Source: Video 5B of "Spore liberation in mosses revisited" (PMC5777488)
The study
The authors film humidity-driven movements of the peristome teeth at the mouth of the spore capsule in the moss Brachythecium populeum, and examine the anatomy of the teeth. Each outer (exostome) tooth is made of two layers, an inner and an outer one.

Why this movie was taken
To see how one layer behaves on its own. A tooth was cut off and treated with pectinase, and one layer was scraped away; this file shows an isolated outer layer. Removal was incomplete: remnants of the inner layer remain on the apical part. The piece lies on filter paper; a water droplet placed about 1 cm away spreads through the paper to it, covers it, and later evaporates. Single colour view through a stereomicroscope; no stain or fluorescent marker is mentioned. Stated recording rate 0.1 fps, playback described as time lapse ×6; these do not clearly give the frame interval. No scale bar or clock; intact teeth average about 306 µm long.

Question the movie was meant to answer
Does the isolated outer layer change length, shape or position during hydration and desiccation, and how quickly?

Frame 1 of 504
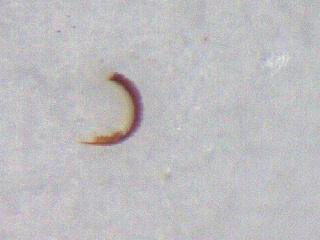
This is one sheet of an exostome tooth, a piece of dead, thickened cell wall, so any movement will come from water entering or leaving wall polymers rather than from living cells or turgor. In an intact tooth the outer and inner layers are bonded face to face. In hygroscopic bilayers generally, if one layer swells more along its length than the other, the mismatch bends the whole strip. In mosses with perfect peristomes, including two other species classed in Brachythecium, the exostome bends inward over the mouth as humidity rises and outward as it dries (PMC6303758), regulating spore release. By bilayer geometry, closing when wet needs the outer side to lengthen more than the inner, or shrink more on drying; which layer is active is still debated (PMC11282784). Separating the layers asks whether the outer one supplies that length change, bends by itself, or does neither.

The isolated layer now rests in a strong C-shaped curve, presumably dry, since the surrounding paper shows no water film. It tapers to the tooth's apex, where ragged, differently pigmented material lines the concave face, probably the inner-layer remnants, so the convex face is probably the outer one; the rest appears smoother and darker. A pale fringe inside the middle of the arc could be thin wall material or an optical halo. The apex may therefore still act as a bilayer, making the cleaner basal and middle region the better test. One frame cannot show whether the curve is built-in or drying-induced.

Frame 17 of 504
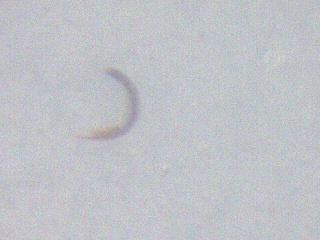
The isolated outer layer holds its curve and length, so nothing yet shows it lengthening or bending. Through most of the interval base, arc and tapering apex keep the same relation to one another. This is what a wall in equilibrium with room air should do, and it gives a dry baseline for the wetting to come.

At the end the layer and its apical remnants suddenly pale, but the paper fibres and nearby specks fade with them and the whole field shifts slightly together, so this is a veil over the view or a disturbance of the setup, not pigment loss or movement of the wall. It may mark water being applied or reaching the piece, or only vapour on the optics or an editing fade; no advancing water front is visible to decide. If water has arrived, the layer has shown no obvious immediate straightening or tightening, including at the apex, where leftover inner layer could still drive bending.

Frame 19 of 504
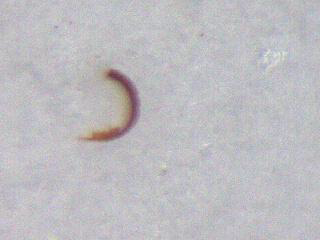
The isolated outer layer has not moved. It regains its full pigmentation within two frames while keeping the same arc, length and base-to-apex gap. The paper fibres and specks sharpen with it and the small displacement is shared by the whole field, so this was a passing veil over the view, and the wall has neither gained nor lost pigment.

Such a quick, complete recovery makes the earlier suggestion that this marked water reaching the piece less likely. Brief fogging or an editing transition fits better, and no water film is evident around the layer now. If humid air did pass over it, neither the cleaner basal and middle wall nor the apex with its inner-layer remnants bent visibly, but so brief an exposure is a weak test.

The yellowish fringe along the concave face returns with the layer, so it may be thin wall residue, although a halo remains possible. If so, the middle region may be less purely outer layer than assumed.

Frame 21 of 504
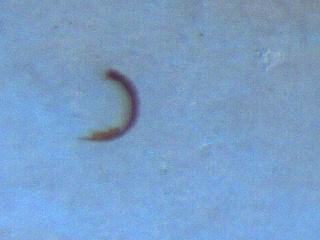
The isolated outer layer still does not bend or lengthen: its base, arc and apex keep their positions relative to one another and to nearby paper fibres, while the tint and brightness of the whole field change within a single frame. Paper and wall change together, so this is altered illumination or camera balance, and the layer's darker look is not evidence of wetting or a pigment change. Someone reaching in to place the droplet could have changed the light, but that is a guess, since neither dropper nor water front is visible.

The wall is therefore probably still near its dry equilibrium. The apex, where inner-layer remnants could provide the mismatch needed for bending, is as still as the cleaner middle and base. This extends the dry baseline but does not yet test the response to liquid water; shape and position will be safer guides to hydration than wall darkness.

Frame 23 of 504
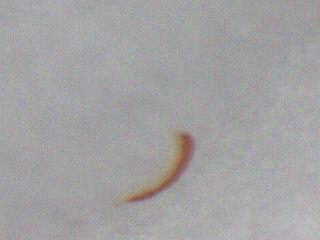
Water has probably now reached the outer layer: within one frame the piece leaves its resting place and opens from a tight C into a shallower arc. The paper's specks and fibre relief vanish together, as they would under a liquid film. The layer's split image midway shows it still moving, consistent with being lifted and carried by flow or surface tension, though a cut or refocus could exaggerate the jump.

The distance from base to apex grows by roughly a third while the length along the curve stays about the same, so the wall has mainly unbent, not elongated. Rolling may add to this, since the pale inner fringe looks broader. The middle opens most and the apical remnants are no longer distinct, so bending is not confined to the apex. Uneven swelling across the wall could cause it, perhaps aided by residual inner layer, but capillary pull could also unbend the strip. Whether this shape persists once the layer settles will help separate these causes.

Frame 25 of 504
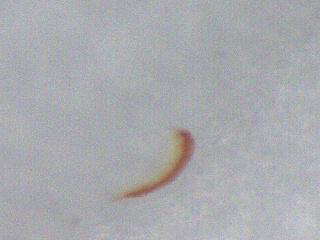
The outer layer keeps the shallower arc it reached during wetting: base-to-apex distance and length along the curve are essentially unchanged, so the fast unbending has given way to a near-stable shape. This makes a momentary capillary tug a less complete explanation and fits a wall whose polymers have quickly taken up water, although surface tension in a persistent film could still hold it open.

The piece is not fully anchored. It drifts slightly toward its concave side while a faint mark on the paper stays put, and the tapered end moves a little more than the broad end. The pale band along the concave edge also looks wider near the broad end, suggesting a slight roll about the long axis, probably as it floats in the film. Because the band moves with the piece, it is more likely wall material or an obliquely seen face than a halo. Rolling changes apparent curvature, so this small motion is not evidence of further bending or swelling.

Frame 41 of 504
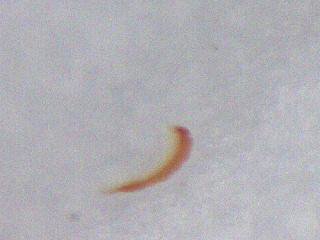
The wetted outer layer has nearly stopped responding: it settles and rolls slightly, but does not bend further. Its base-to-apex distance and the depth of its arc are essentially unchanged, so after the abrupt opening neither continued straightening nor lengthwise swelling can be resolved. Either its wall polymers took up water almost as fast as it arrived, or the film set the shape mechanically.

The layer turns by only a few degrees, with its tapered end travelling further than its broad end, mostly early in the interval. Part of the movement is shared with the paper mark, so true drift is smaller. A broader, warmer-toned strip of wall is now exposed along the middle, which fits a roll bringing more of the tooth's face into view. Swelling across its width or sharper focus could contribute, since the paper specks are also clearer. The sustained open shape weakens a transient flow effect, but only drying can show whether this curvature is reversible.

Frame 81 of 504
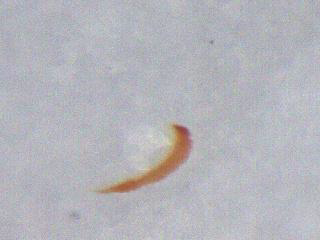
The outer layer is still wet and has stopped opening: its curvature no longer changes, although a little more of it comes into view. The broad end stays nearly in place while the visible tip reaches further out, adding about 5 percent to the base-to-apex distance. The angle the arc turns through stays near 60 degrees and the depth of the arc grows rather than shrinks, so this is not further unbending. The visible wall also broadens a little through the middle. A slight roll, and the faint tip lifting or sharpening into view, explain this better than lengthwise swelling. The two paper marks shift differently, as they might if the water surface refracting the view is changing shape or one speck is floating.

Late in the interval a pale patch grows inside the curve, right against the wall. It probably marks a curved meniscus beginning to form there as the film thins, though evaporation itself cannot be seen. The layer has not recurled, so any water loss has not yet reversed the opening, and surface tension may soon pull on it alongside shrinkage of the wall.

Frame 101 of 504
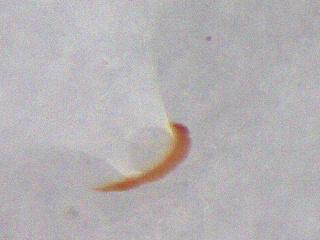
The outer layer keeps its opened shape while the water film around it begins to drain or evaporate, so its wall polymers are probably still saturated. Base-to-apex distance and arc depth are unchanged within what can be resolved, and the small displacement is largely shared with the paper marks.

The pale patch inside the curve has grown steadily into a fan, its two bright edges anchored near the broad end and partway toward the tapered end. This supports the meniscus reading: the water surface is probably catching on the wall as the film thins. A greyer, rounded pocket widening against the concave face may be water held there by capillarity, though its depth cannot be judged.

Despite this rearrangement of the surface, the layer neither recurls nor straightens, including toward the apex where inner-layer remnants may persist. Surface tension is therefore causing no visible new bending, though it could still help hold the strip open. Loss of free water has evidently not yet become enough wall drying to restore the curl.

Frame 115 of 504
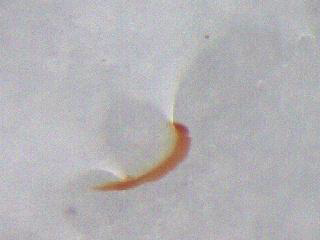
The outer layer remains open and probably saturated while the water surface around it keeps changing shape, so free water is moving or leaving before the wall visibly responds. The tip and both paper marks shift together by a similar small amount, and the arc neither tightens nor flattens, even toward the apex with its possible inner-layer remnants.

The bright edge at the broad end stays pinned to the wall, but its outer part swings steadily toward the convex side. The other edge shortens and curls around the tapered end, its contact creeping tipward. This fits a meniscus hanging from the wall as the film thins, and glints of paper relief emerging beyond the convex side support thinning. The rounded grey pocket roughly doubles in width, so it may be refraction by a sloping surface rather than accumulating water, as I suggested earlier.

The wall holds its shape while the meniscus reorganises, so any change in capillary pull is too weak, or too balanced, to bend it noticeably.

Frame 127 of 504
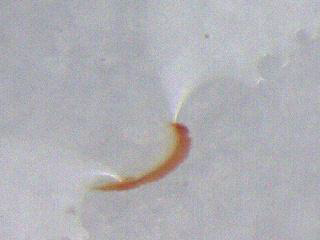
The outer layer still holds its open arc while the free water around it retreats unevenly. The grey pocket on the concave side keeps widening until it merges with the surrounding grey field. A small volume held by capillarity should not spread that far, so it is more likely drained or flattened film, and my early idea of a trapped pocket now looks wrong.

The pale sloping zones have meanwhile pushed past both ends toward the convex side. Their leading edges turn scalloped and glinting where paper fibres seem to snag them, and one passes the speck beyond the tip. This fits a water margin sweeping across the field and being held back by the wall, with deeper water probably remaining on the convex side, though depth cannot be measured.

The meniscus still grips the broad end and slips slightly tipward near the apex, yet the layer neither recurls nor lengthens measurably. Its polymers are probably still saturated from the wet paper, and even this lopsided capillary pull does not visibly bend it.

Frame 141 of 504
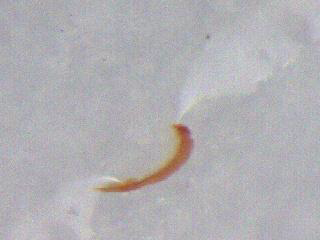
The outer layer remains open while the retreating water margin narrows around it, so its wall polymers are probably still hydrated from the damp paper. The sloping band beyond the broad end loses its rear part first: its concave-side edge sweeps past the nearby speck, which then looks sharper, as other specks do on that side. This supports a thinned film there. Its leading edge advances less and its scalloped outline smooths, as if passing the fibres that had snagged it.

The meniscus stays attached to the wall, but its contact slips across the broad end toward the convex corner, and the pale zone around the apex contracts. As it does, a bump on the concave face near the apex becomes clearer, probably the inner-layer remnants. The broad end shifts very slightly toward its convex side relative to the speck, perhaps drawn by the receding water. Base-to-apex distance reads 3 to 4 percent shorter, but the convex edge keeps its radius and the faint tip lies in the contracting pale zone, so this is probably a hidden tip rather than shrinkage or recurling, including near the remnants.

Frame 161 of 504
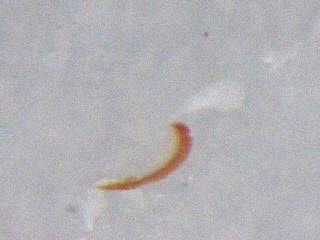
The isolated outer layer keeps its open arc while the free water around it dwindles to separate remnants, so loss of surface water has still not become visible drying of the wall. Off the broad end, the sloping zone narrows mainly because its concave-side margin catches up with a slower leading margin. It thins at a waist and splits: a smooth patch stays near the wall, and a glinting one stays almost where paper fibres had snagged it. At the apex, the raised bright arc flattens onto the wall and its pale tail shrinks.

Paper detail is now similar on both sides, with a small speck clearer beyond the convex face, so my suggestion of deeper water there no longer holds; the film has probably thinned on both sides. Bright contact at the broad end also fades, implying a weaker capillary grip. Yet the arc does not snap back, which makes surface tension less likely as the main thing holding it open; wet paper probably keeps the polymers swollen. The base-to-apex distance and the radius of the convex edge hold within about 2 percent. The visible wall narrows slightly, so the layer is probably settling toward its edge as the film drains.

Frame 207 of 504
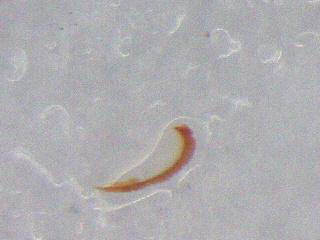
The outer layer stays open as the free water around it breaks up into local menisci, so its wall polymers are probably still wet. The change is slow at first: the smooth patch off the broad end narrows, splits and wraps around that end, while a pale patch spreads along the convex side near the apex. Then, late in the interval, sharp bright lines appear quite abruptly across the paper, many of them looped, as if the film had thinned enough to hang on individual raised fibres.

One such line now bridges the concavity from around the broad end to the apical region, and others run along the convex side. The piece is therefore probably sitting in its own collar of capillary water, and my inference that surface tension was losing its grip was premature. Base-to-apex distance is unchanged within error. The middle shifts slightly toward the convex side and the pale inner band changes outline, which suggests a small roll rather than recurling. Only loss of this collar will test drying of the wall itself.

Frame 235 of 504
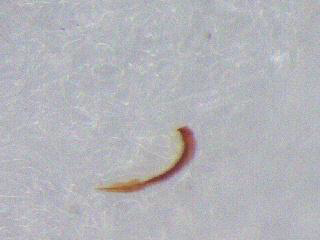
The outer layer has lost its visible collar of free water and still holds the open arc, so that collar was not what kept it open. At first the film drains slowly: water edges lengthen and link across the paper, while the line bridging the concavity stays pinned near both ends, fading and sagging slightly toward the wall. Within the last few frames this network vanishes and dry-looking fibre relief appears, including inside the arc. Base-to-apex distance is unchanged within error.

The base and middle darken abruptly, and their pigmented band narrows while the paper barely changes. Air replacing water at the wall surface would alter refraction enough to do this; a slight roll or shrinkage across the layer may add to the narrowing. The apical part stays paler, with a clear shoulder probably marking the inner-layer remnants.

The wall polymers are probably still moist from damp paper, though adhesion to the fibres could also hold the shape. Drying of the wall itself is only now being tested.

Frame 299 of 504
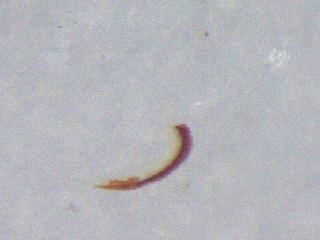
The outer layer loses its last surface water and still does not recurl. Within a few frames the glints on the paper fibres disappear and the paper turns evenly matte, so the fibre relief I called dry-looking was probably still a thin wet coating. The warm flush along the convex side of the base gives way to uniformly dark wall, as dark as before wetting. The inner-layer remnants follow more slowly: they darken over roughly 45 frames while their edge becomes ragged and notched, with a clear step where the cleaner outer layer begins. Air replacing water against the wall would explain all this. The delay suggests that the remnants, or crevices beneath them, hold water longer than the cleaner wall.

After that almost nothing changes. Base-to-apex distance stays within about a percent, the convex edge nearly keeps its radius, and the small displacement is largely shared with the paper specks. The layer now lies nearly edge-on, much as before wetting, and its length along the curve agrees within about 5 percent, yet base and apex are over 40 percent farther apart. Rolling about the long axis could not separate them like that, so the opening at wetting was probably a true change of shape. Its persistence, if the wall is now drying, weakens the idea of reversible swelling, though residual moisture or adhesion to the paper could still hold the arc open.

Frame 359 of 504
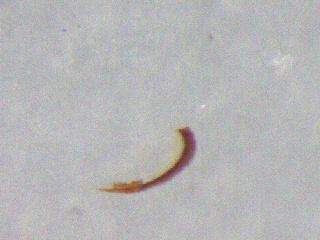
The isolated outer layer does not visibly move as drying presumably continues: its base-to-apex distance stays within a percent, the depth of its arc changes by no more than a few percent, and nearly all its displacement is shared with the paper specks. The apex, where inner-layer remnants could still make a working bilayer, does not bend either. A wall this thin should lose its bound water soon after the paper surface dries, so the continued stillness suggests that little drying-driven bending is left in this layer on this paper. The tight C seen before wetting has not returned. A simple reversible swelling would have brought it back, so the opening looks like a one-way change of shape, forced by flow or by release of stress in the treated wall. Damp paper or adhesion to its fibres could still mask a response.

The boundary between pigmented wall and pale inner fringe warms slightly in tint, and the remnants' notched edge looks squarer; a slight roll or slow drying could explain both. I earlier took the fringe's movement with the piece as evidence of wall material, but optical colour fringing would move with it too.

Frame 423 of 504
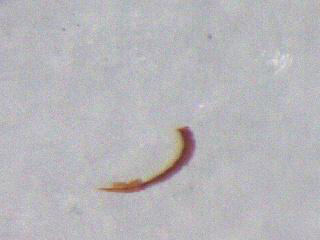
The outer layer again neither bends nor changes length measurably. Its base-to-apex distance stays within about a percent, the arc keeps its depth within a few percent, and the tiny displacement is shared with the paper specks. With the paper long matte, the layer has probably come close to equilibrium with room air. The cleaner base and middle therefore show no bending of their own as they dry. That does not make this layer passive in the intact tooth. Closing when wet requires the outer side to lengthen more than the inner, and in a thin bilayer a length difference of only a few percent, close to what this view can resolve, could bend the tooth appreciably. A single layer with no partner need not bend at all.

The apical remnants change slightly and gradually: their profile looks lower, and a darker strip of outer wall is easier to follow beneath them toward the tip. Shrinkage of the remnants on drying could do this, but specks on the paper also sharpen, so a small focus change or roll is at least as likely. If the remnants are shrinking, they are too sparse or too poorly attached to bend the apex visibly.

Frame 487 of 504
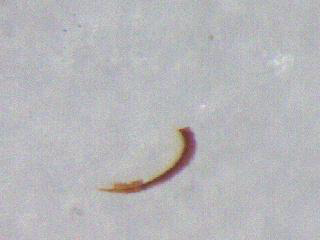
The outer layer has stopped responding altogether: base, arc and apex keep the same relation to one another, and the whole piece shifts by only a hair, together with the paper specks. A wall still losing bound water should show some slow drift if its curvature depended strongly on hydration, so it has probably equilibrated with room air. The tight C seen before wetting has not come back. The layer rests nearly edge-on, as it did then, so a change of viewing angle by rolling does not explain the difference. A shape imposed once by the incoming water, or a one-time release of stress in the wall, fits better, although adhesion to the paper could still hide a weak tendency to curl.

The inner-layer remnants keep their notched outline, and the darker strip beneath them varies only slightly, without a trend. The lowering I noted last time has not continued, so focus or a small roll explains it better than shrinkage. The apex stays still too, so these remnants do not visibly bend it as a bilayer.

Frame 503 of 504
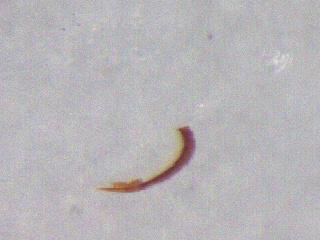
The outer layer ends the movie as it has been since the paper dried, with arc, length and apex unchanged. Its shift of a hair is shared with the paper specks, and the base-to-apex distance agrees within about a percent. The apical remnants look slightly lower and crisper, but by no more than they have fluctuated before, so they are not visibly bending the tip either.

The drying half of the test is the cleaner one: from wet film to matte paper, the layer kept nearly the same length and curvature, so this isolated wall shows little bending of its own. A lengthwise shrinkage of a couple of percent would escape notice, yet could matter in a bilayer, where closing when wet needs the outer side to lengthen more than the inner. The movie therefore cannot say whether this layer is active or passive in the intact tooth. The one abrupt opening at wetting never reversed. Rolling alone cannot account for it, so flow that reshaped the piece, a one-time release of stress in the pectinase-treated wall, or a curl now held back by adhesion to the paper remain possible.

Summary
This dead cell-wall sheet can move only through water: polymers swelling or shrinking, or liquid pushing and pulling it. Joined to an inner layer, it could form a bending bilayer; alone, it shows its own response. Times are frame numbers, because the real interval is unclear. From frames 1 to 21 the presumably dry layer holds a tight C. Water probably arrives around frames 21–23: within one frame the piece is carried away and opens. Once settled, its base-to-apex distance is over 40 percent greater, while its length along the curve agrees within about 5 percent. From frame 41 its curvature hardly changes. From about frames 81 to 235 menisci form, pin to its ends and disappear as the film drains; the arc persists, while the visible wall narrows by about a third and the apical remnants come into profile, as if the layer rolls slowly onto its edge. The base and middle darken over frames 233–236, the remnants only by about frame 280. Until frame 503 the layer neither recurls nor shortens visibly. Its stillness during drying does not make it a passive resistance layer. Companion films show the intact teeth closed when wet and opening as they dry, which by geometry needs the outer side to lengthen more when wet, and a few percent could suffice.

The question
Partly answered. Position changes abruptly at wetting (frames 21–23): relative to specks on the paper, the broad end ends up about 0.7 of the layer's length away and the tip about 0.4. Shape changes in the same step, from a tight C to a shallower arc (compare frames 1 and 41). Most unbending is in the middle, whose turning falls from about 85 to under 40 degrees, while the basal third stays at least as tightly curved. No length change can be resolved beyond about 5 percent, because of rolling, blur and the faint tip. Drying gives the clearer result: between frames 235 and 503 base-to-apex distance falls by at most about one percent and the arc stays within a few percent of its radius, so no recurling appears. The opening cannot be assigned to swelling rather than flow, because the piece was unanchored, but rolling alone does not explain it. Speed in seconds cannot be given; the shape change takes about one frame.

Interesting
1. The layer is curved both wet and dry, but its final dry arc is shallower than its first. Both are seen nearly edge-on with similar length, so this is probably a real shape change: flow that reshaped the piece, one-time release of stress stored in the wall, perhaps loosened by pectinase, or a curl held back by adhesion. I am confident of the difference, not its cause. Clamp the base, film from two angles and repeat wetting cycles, with mechanically separated controls.

2. The wall looks paler and warmer when wet and returns on drying to its original darkness (frames 20, 127, 244), but the apical remnants lag the cleaner wall by roughly 45 frames. Water probably fills surface relief or pores and reduces scattering, and the remnants may hold it longer. The recovery is clear, the mechanism moderately sure. Measure transmission under fixed light at controlled humidity, and compare with electron microscopy of the surface.

3. Menisci pin at the broad end and near the apical remnants (frames 101–207) while the layer seems to roll onto its edge. Edges or surface chemistry may hold water, which in intact teeth could load or wet them unevenly. The pinning is fairly certain, its function speculative. Measure contact angles along both faces, and compare vapour with liquid wetting.

